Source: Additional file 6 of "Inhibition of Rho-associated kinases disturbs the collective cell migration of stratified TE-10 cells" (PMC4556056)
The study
The authors grow TE-10 cells, a line from a human esophageal squamous cell carcinoma, at high density in a silicone stencil on glass so that they form a multilayered sheet. They scrape away about half of the sheet, remove the stencil, and film what remains. They test ROCK inhibitors and siRNAs against ROCKs or RhoA.

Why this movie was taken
It is a control, treated with vehicle only, for comparison with drug-treated sheets. Single phase-contrast view; no fluorescent marker is shown. Nuclear (H2B-GFP) movies of control cells are separate files. Fine lines were drawn on the glass as guides for observation. According to the methods, time-lapse images were taken every 15 or 30 min for 48 h, starting 24 h after wounding, at 37 °C; the interval for this file is not given. No clock or scale bar is visible. The paper has two control phase-contrast movies (files 4 and 6) and does not say how they differ.

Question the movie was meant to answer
Without inhibitor, how do the cells at and behind the wound edge behave over time, and how do they move relative to their neighbours?

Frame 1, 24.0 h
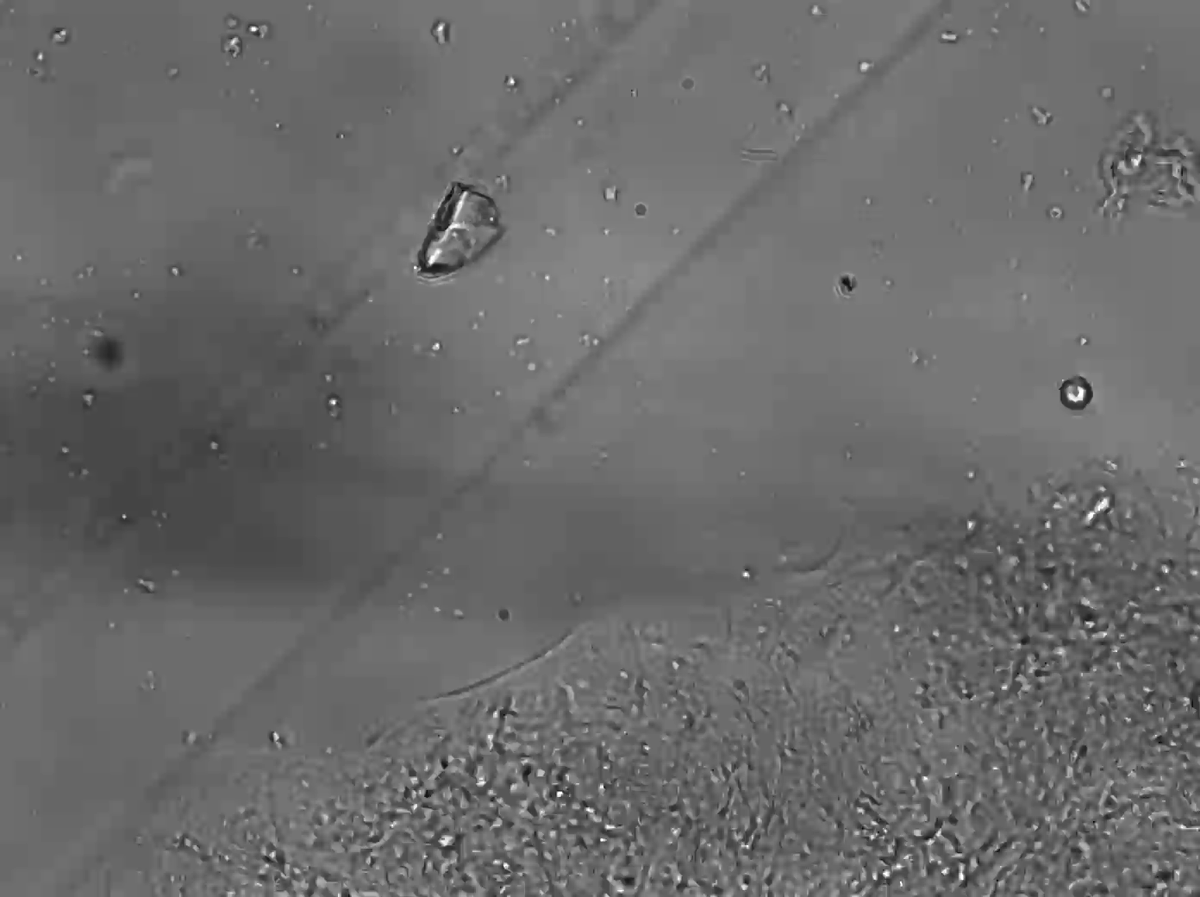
The TE-10 carcinoma cells form a crowded, multilayered sheet that has lost its neighbours on one side and now borders open glass. In epithelia generally, cells at such a free edge extend Rac- and Arp2/3-driven lamellipodia and pull on the substrate through integrins, while cadherin junctions pass tension to the cells behind. RhoA, acting through ROCK, activates myosin II, which contracts the cortex, helps retract cell rears and can tension actin cables along the margin. Stacking adds a question a monolayer cannot pose: do upper and rear cells keep their places, or slide past those beneath and ahead? This vehicle-treated sheet shows the behaviour with ROCK signalling intact.

One day after wounding, the sheet still has a coherent front and no cells clearly scattered ahead of it. Behind the front the tissue is dense, granular and refractile, as expected of piled-up cells, and individual borders are hard to resolve. At the margin it thins into flat, low-contrast zones bounded by smooth arcs, probably broad lamellae of well-spread leading cells; an actin cable could also smooth such an edge, but phase contrast cannot show it. The glass ahead holds only scattered particles and fragments, probably scraping remnants. One still frame cannot reveal speed or neighbour exchange.

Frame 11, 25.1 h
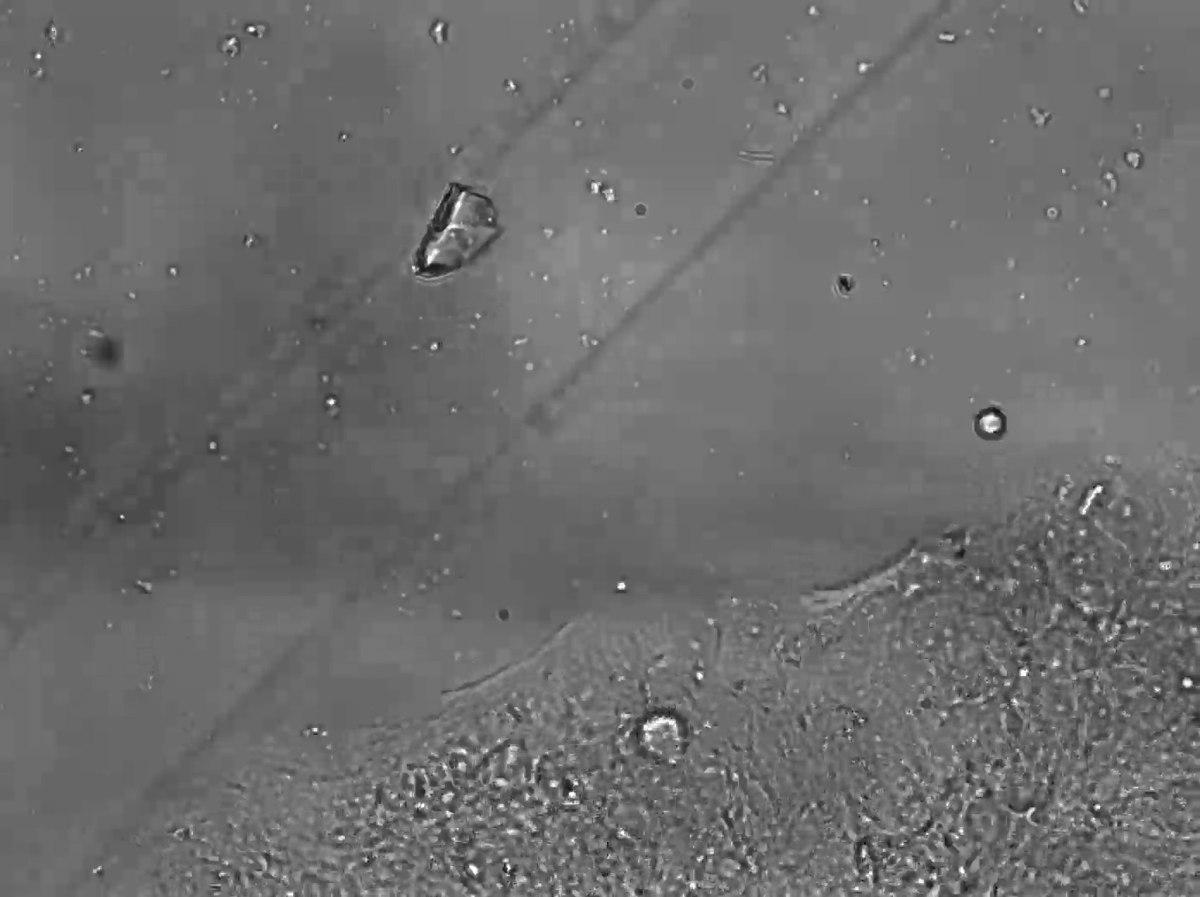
The front holds its ground while one stretch of its margin is remodelled, with little net advance over the hour. Toward the densest part of the sheet, the faint curved lamella seen at the start gives way by 24.5 h to a sharp, thick ridge slightly behind its former outer arc; by 25.1 h the ridge is shorter. This suggests local retraction or folding of a leading lamella, for which actomyosin contraction under RhoA-ROCK is a plausible driver; a ruffle or a focus change could contribute to the contrast. The neighbouring smooth arc stays nearly in place, so the change is local, not a coordinated pull by the whole edge.

Behind the margin, a large refractile body appears abruptly by 24.5 h and stays nearly put, becoming rounder. It may be a cell rounding for mitosis or death, or a detached cell that landed from the medium. The sheet remains cohesive; its cell borders are too indistinct to judge neighbour exchange.

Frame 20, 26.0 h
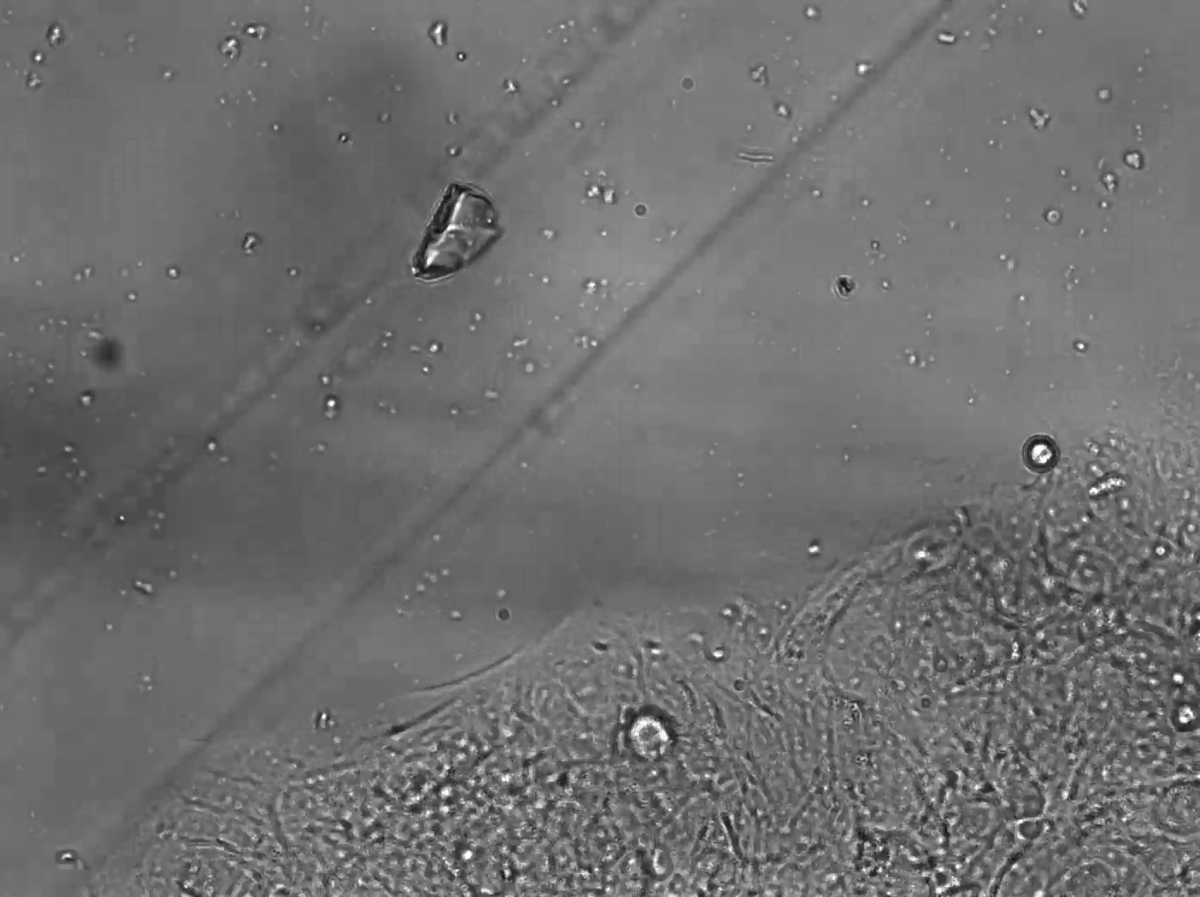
The front stays cohesive and keeps remodelling, with at most a slight advance. Toward the densest part of the sheet, the thick ridge shrinks by 25.5 h and is gone at 26.0 h, replaced by long, curved cell outlines running obliquely back into the sheet. Because the tissue there re-spread without lasting loss of ground, the ridge now looks more like a transient fold or ruffle than sustained retraction. The neighbouring smooth arc has shifted slightly along the margin, and a second thin edge lies just behind it, probably overlapping lamellae.

Behind the margin, streaks pointing roughly toward the front are clearer from 25.5 h, which may reflect cells elongating under tension, though sharper focus contributes. The refractile body within the sheet barely moves. A round body over the glass shifts toward the sheet while nearby particles stay put, so it is probably a loose cell drifting, not migrating. Neighbour exchange still cannot be judged.

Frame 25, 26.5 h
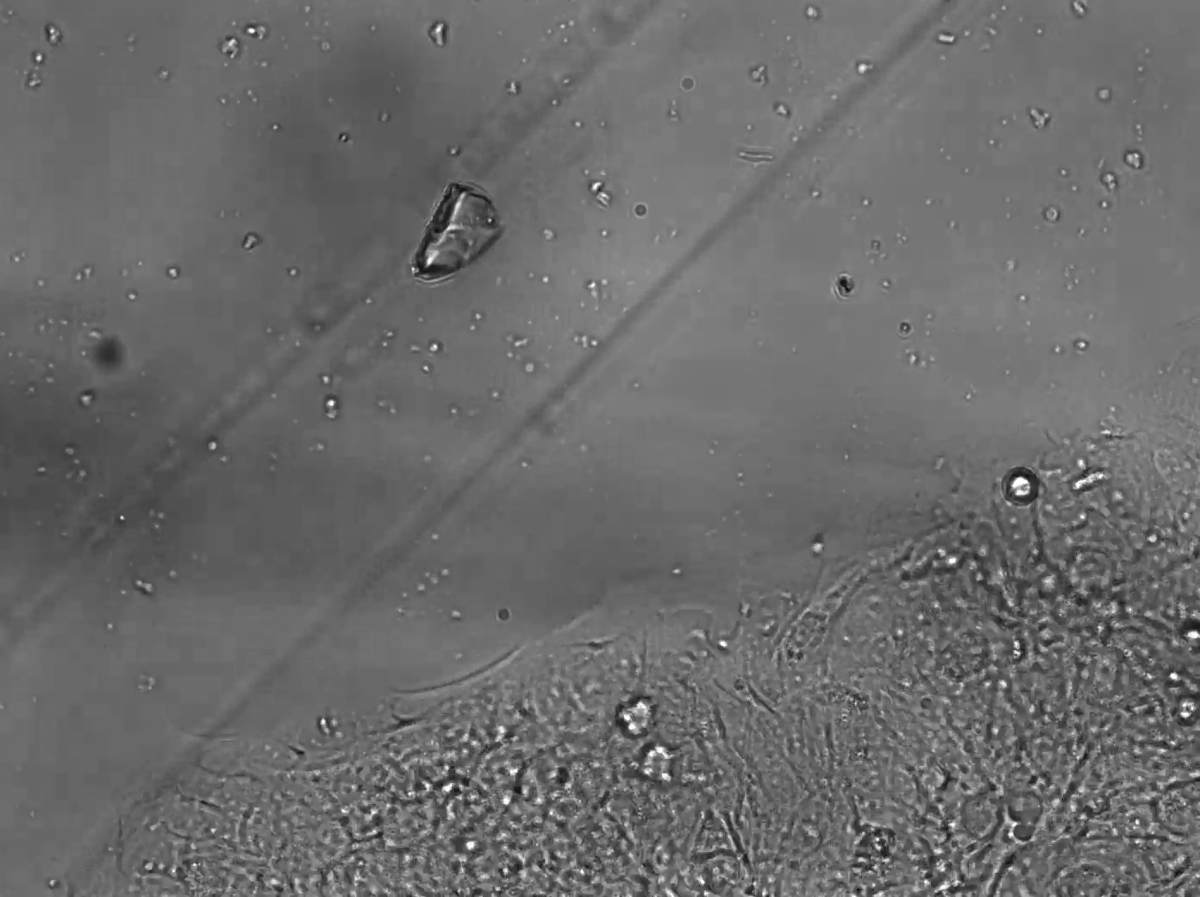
A cell within the sheet appears to have divided while the front kept its cohesion and edged forward in places. The large refractile body behind the margin is still single just after 26.0 h, but by 26.5 h two smaller, similar-sized bodies lie side by side in its place. With rounding first seen at 24.5 h, this fits a cell rounding up, then cleaving; RhoA normally drives the actomyosin ring in cytokinesis. This makes mitosis more likely than the death or landed-cell readings I left open, although the lumpy outlines could be cortical blebbing or early apoptotic fragmentation; respreading would settle it. The pair is aligned roughly across the front, but one division shows no orientation bias.

Near the dense end of the sheet, thin cell edges now reach slightly farther over the glass, suggesting local lamellar extension, while the smooth arc barely moves. The loose round body shifts again and now overlaps the sheet's margin, still probably as a passenger.

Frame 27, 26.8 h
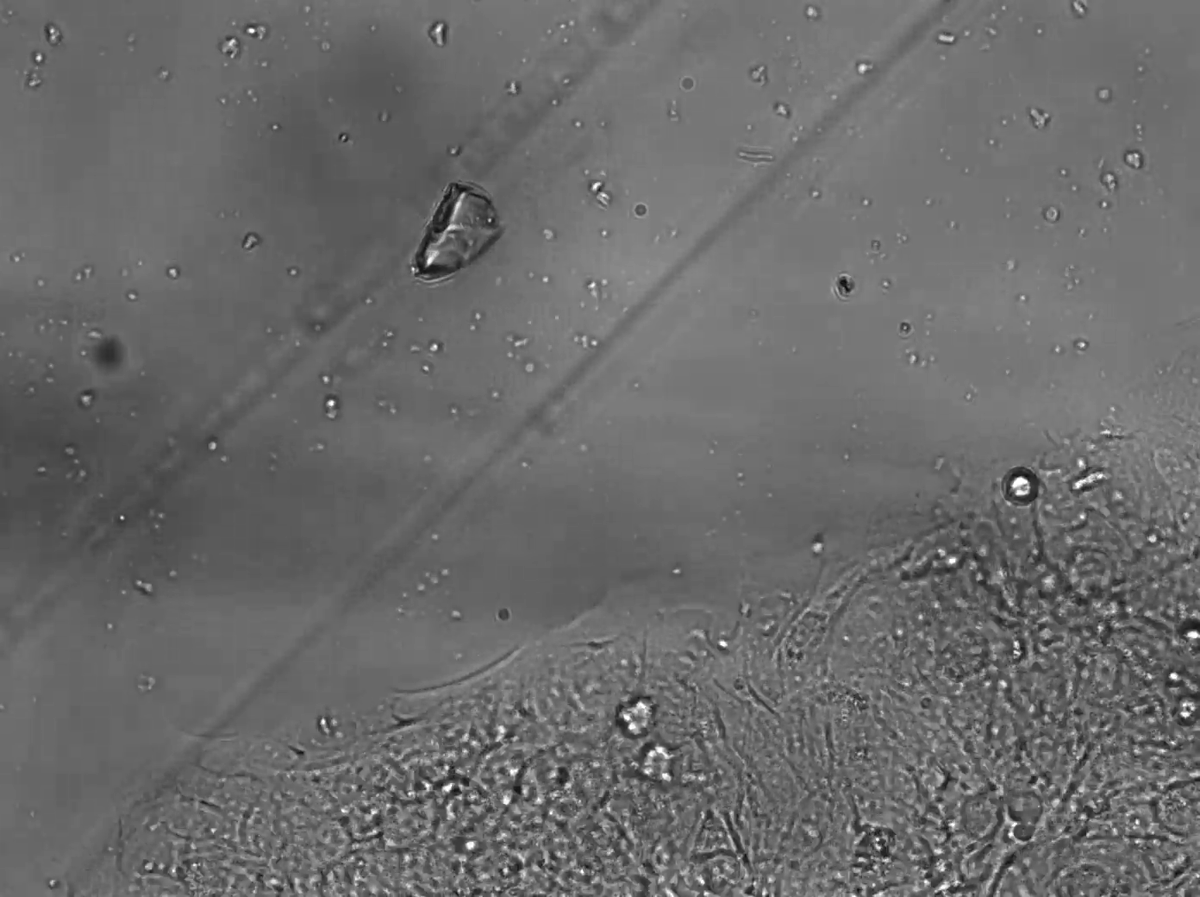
The sheet shows no visible change over this interval. The leading lamellae, the cell outlines behind them and even the fine granular texture of the crowded tissue keep the same positions. In living cells, granules normally shuffle and thin lamellar edges flicker within minutes, so such complete stillness more likely means the same exposure is repeated than that migration has paused. A 30-min acquisition interval would fit this, so the abrupt changes noted earlier may partly reflect sparse sampling.

The two refractile bodies behind the margin remain rounded and side by side, without respreading or further fragmentation. If these are repeated images, that adds no evidence for or against division. The loose round body also keeps its place at the sheet's margin, so whether it has attached there is still unknown. Front speed and neighbour exchange cannot be judged from this interval.

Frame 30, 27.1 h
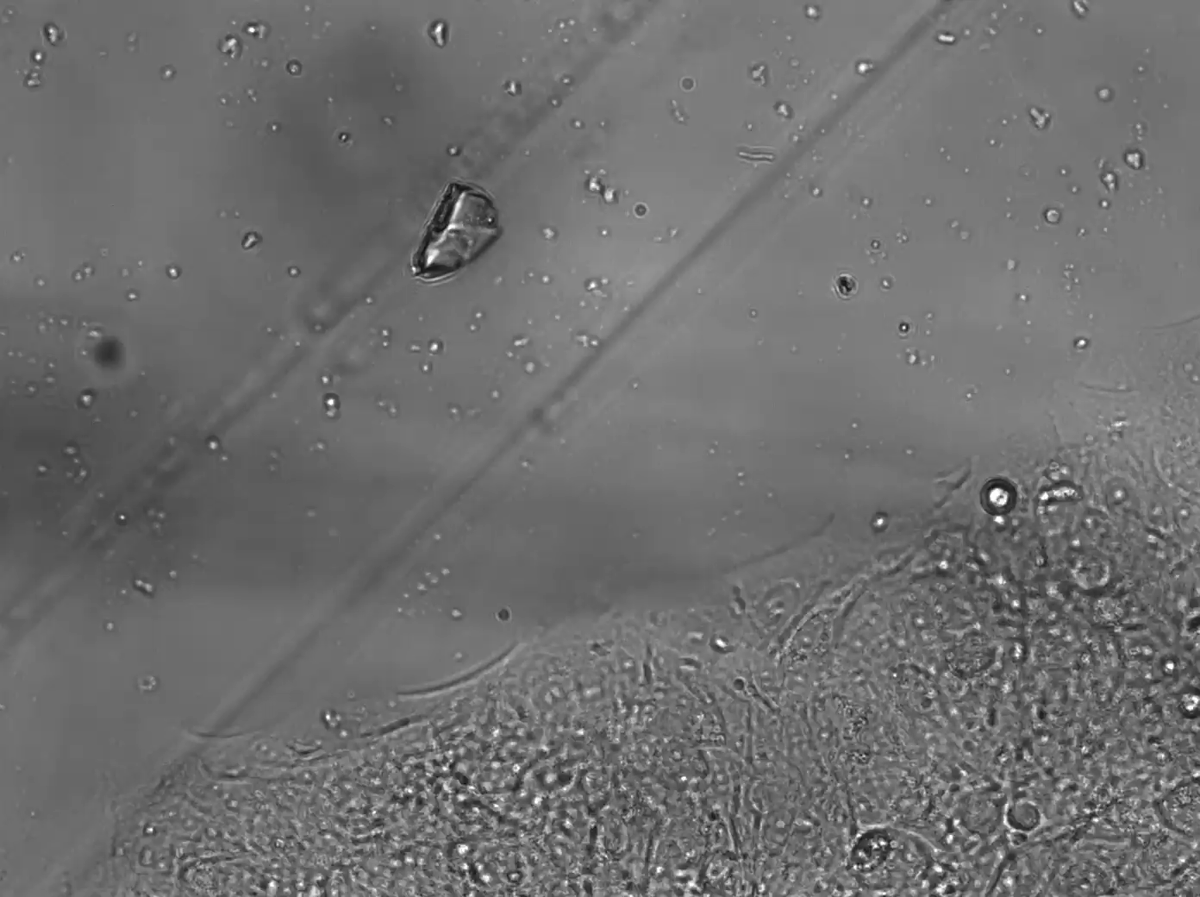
The leading cells push thin lamellae farther over the glass while the sheet stays joined. Toward the dense end, a new, faintly curved edge lies ahead of the obliquely elongated cells, and another small fold appears near the loose round body; fine edges also show farther along the front. Local Rac- and Arp2/3-driven protrusion is a likely cause, though sharper focus makes such thin edges easier to see. The smooth arc hardly advances, so progress remains uneven, and the elongated cells behind keep their arrangement.

The two refractile bodies vanish within one sampling step, most likely because two daughter cells flatten back into the crowd. In the matched H2B-GFP movie of this field (Additional file 7), one bright chromosome plate had become two separate masses by 26.5 h, and these now dim toward the level of their neighbours, as decondensing daughter nuclei would. Falling cortical tension and renewed integrin adhesion normally drive such respreading; the daughters' borders cannot be picked out here. The loose round body has moved along the margin again, so it is not firmly attached.

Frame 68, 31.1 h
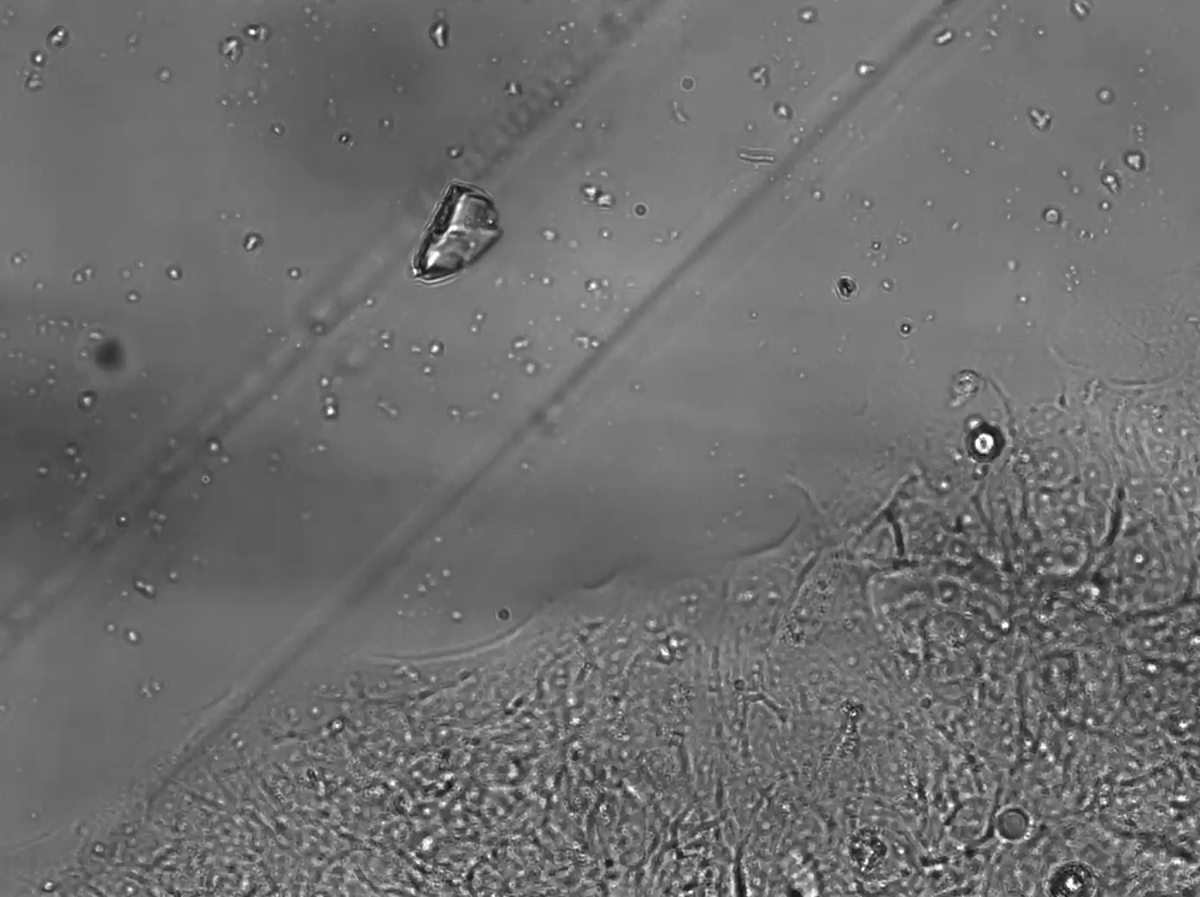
The front has now clearly advanced as one connected sheet, and a leading cell at the central margin has divided without breaking it. At 28.5 h this cell draws up its edge and thickens, at 29.1 h it shows bright lobes, and by 29.6 h it has flattened, leaving two small bright bodies. The matched H2B-GFP movie (Additional file 7) shows a chromosome plate there at 28.5 h and two separated sets at 29.1 h, so this contraction is mitotic rounding rather than a failed protrusion.

The dense end gains most, about one nuclear diameter over four hours, the opposite flank less, and the centre least, although its smooth arc has moved outward and flattened. Nuclei move up with the lamellae, so cells translocate as well as spread. No cell migrates away alone, as expected of protrusive cells held by cadherin junctions.

At the dense end, thick dark strands build up from about 29 h, some pointing toward the front; they are probably elongated cells or folds under actomyosin tension. Two rounded bodies deeper in the sheet barely shift, hinting that the rear moves less, unless they merely rest on top. Neighbour exchange remains unresolved.

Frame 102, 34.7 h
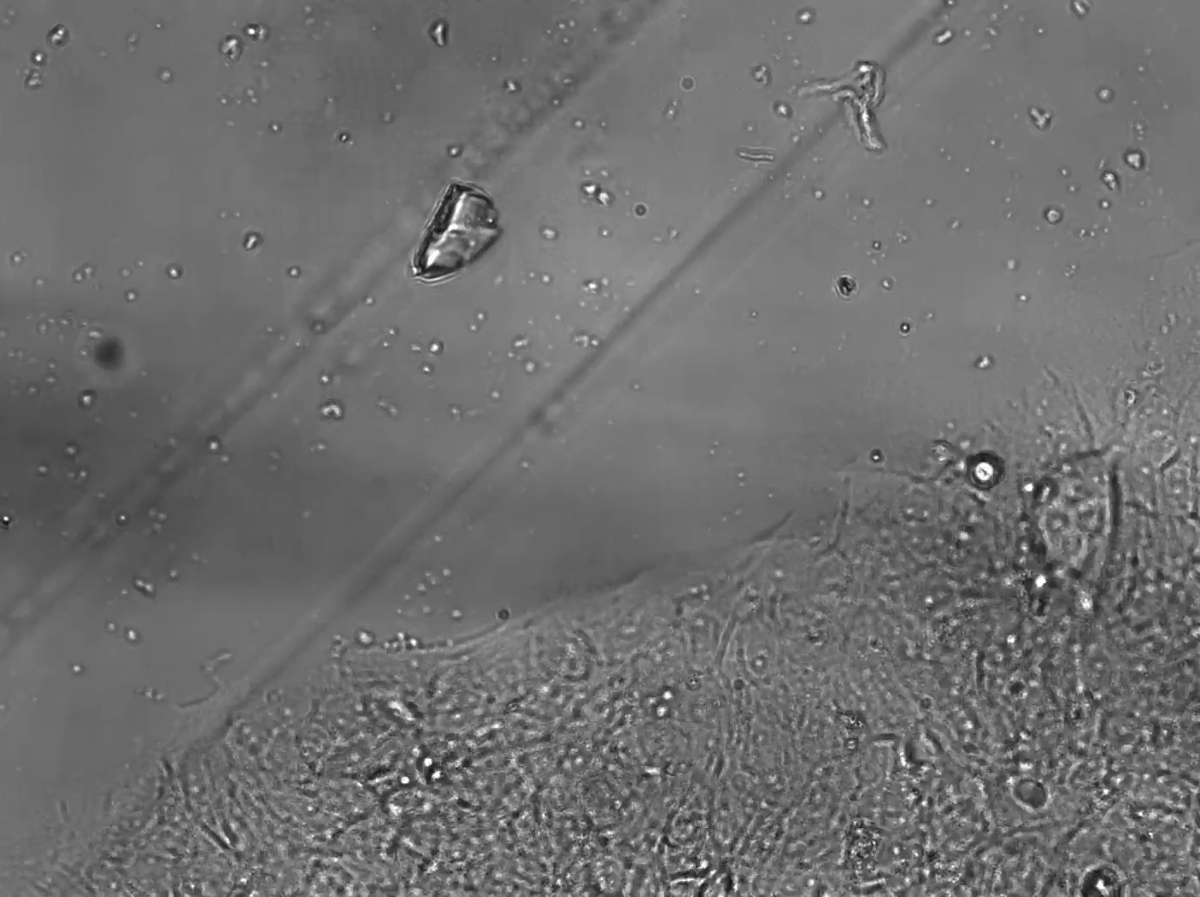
The sheet keeps spreading as one connected front, fastest at its two ends, and one leading-zone cell has probably divided. Thin lamellae at the dense end reach farther over the glass, cells on the opposite flank extend along the guide line, and the central margin gains less. No cell escapes ahead; the branched fragment on distant glass appears abruptly, so it probably settled from the medium.

Just behind the margin, a pale oval cell becomes distinct by 32.3 h and shows a central bar at 32.9 h, resembling a metaphase plate. Two bright parts lie apart at 33.6 h and are no longer distinct by 34.1 h, fitting cytokinesis and respreading, though death remains possible. By 34.7 h another swollen cell nearby contains round inclusions, perhaps vacuoles; its fate is open.

The dark strands largely disperse, so that tension or folding was temporary. One deeper rounded body now moves forward while a granular streak nearby stays put, hinting at unequal movement within the sheet. The loose body slips backward, then forward, so it does not track the front.

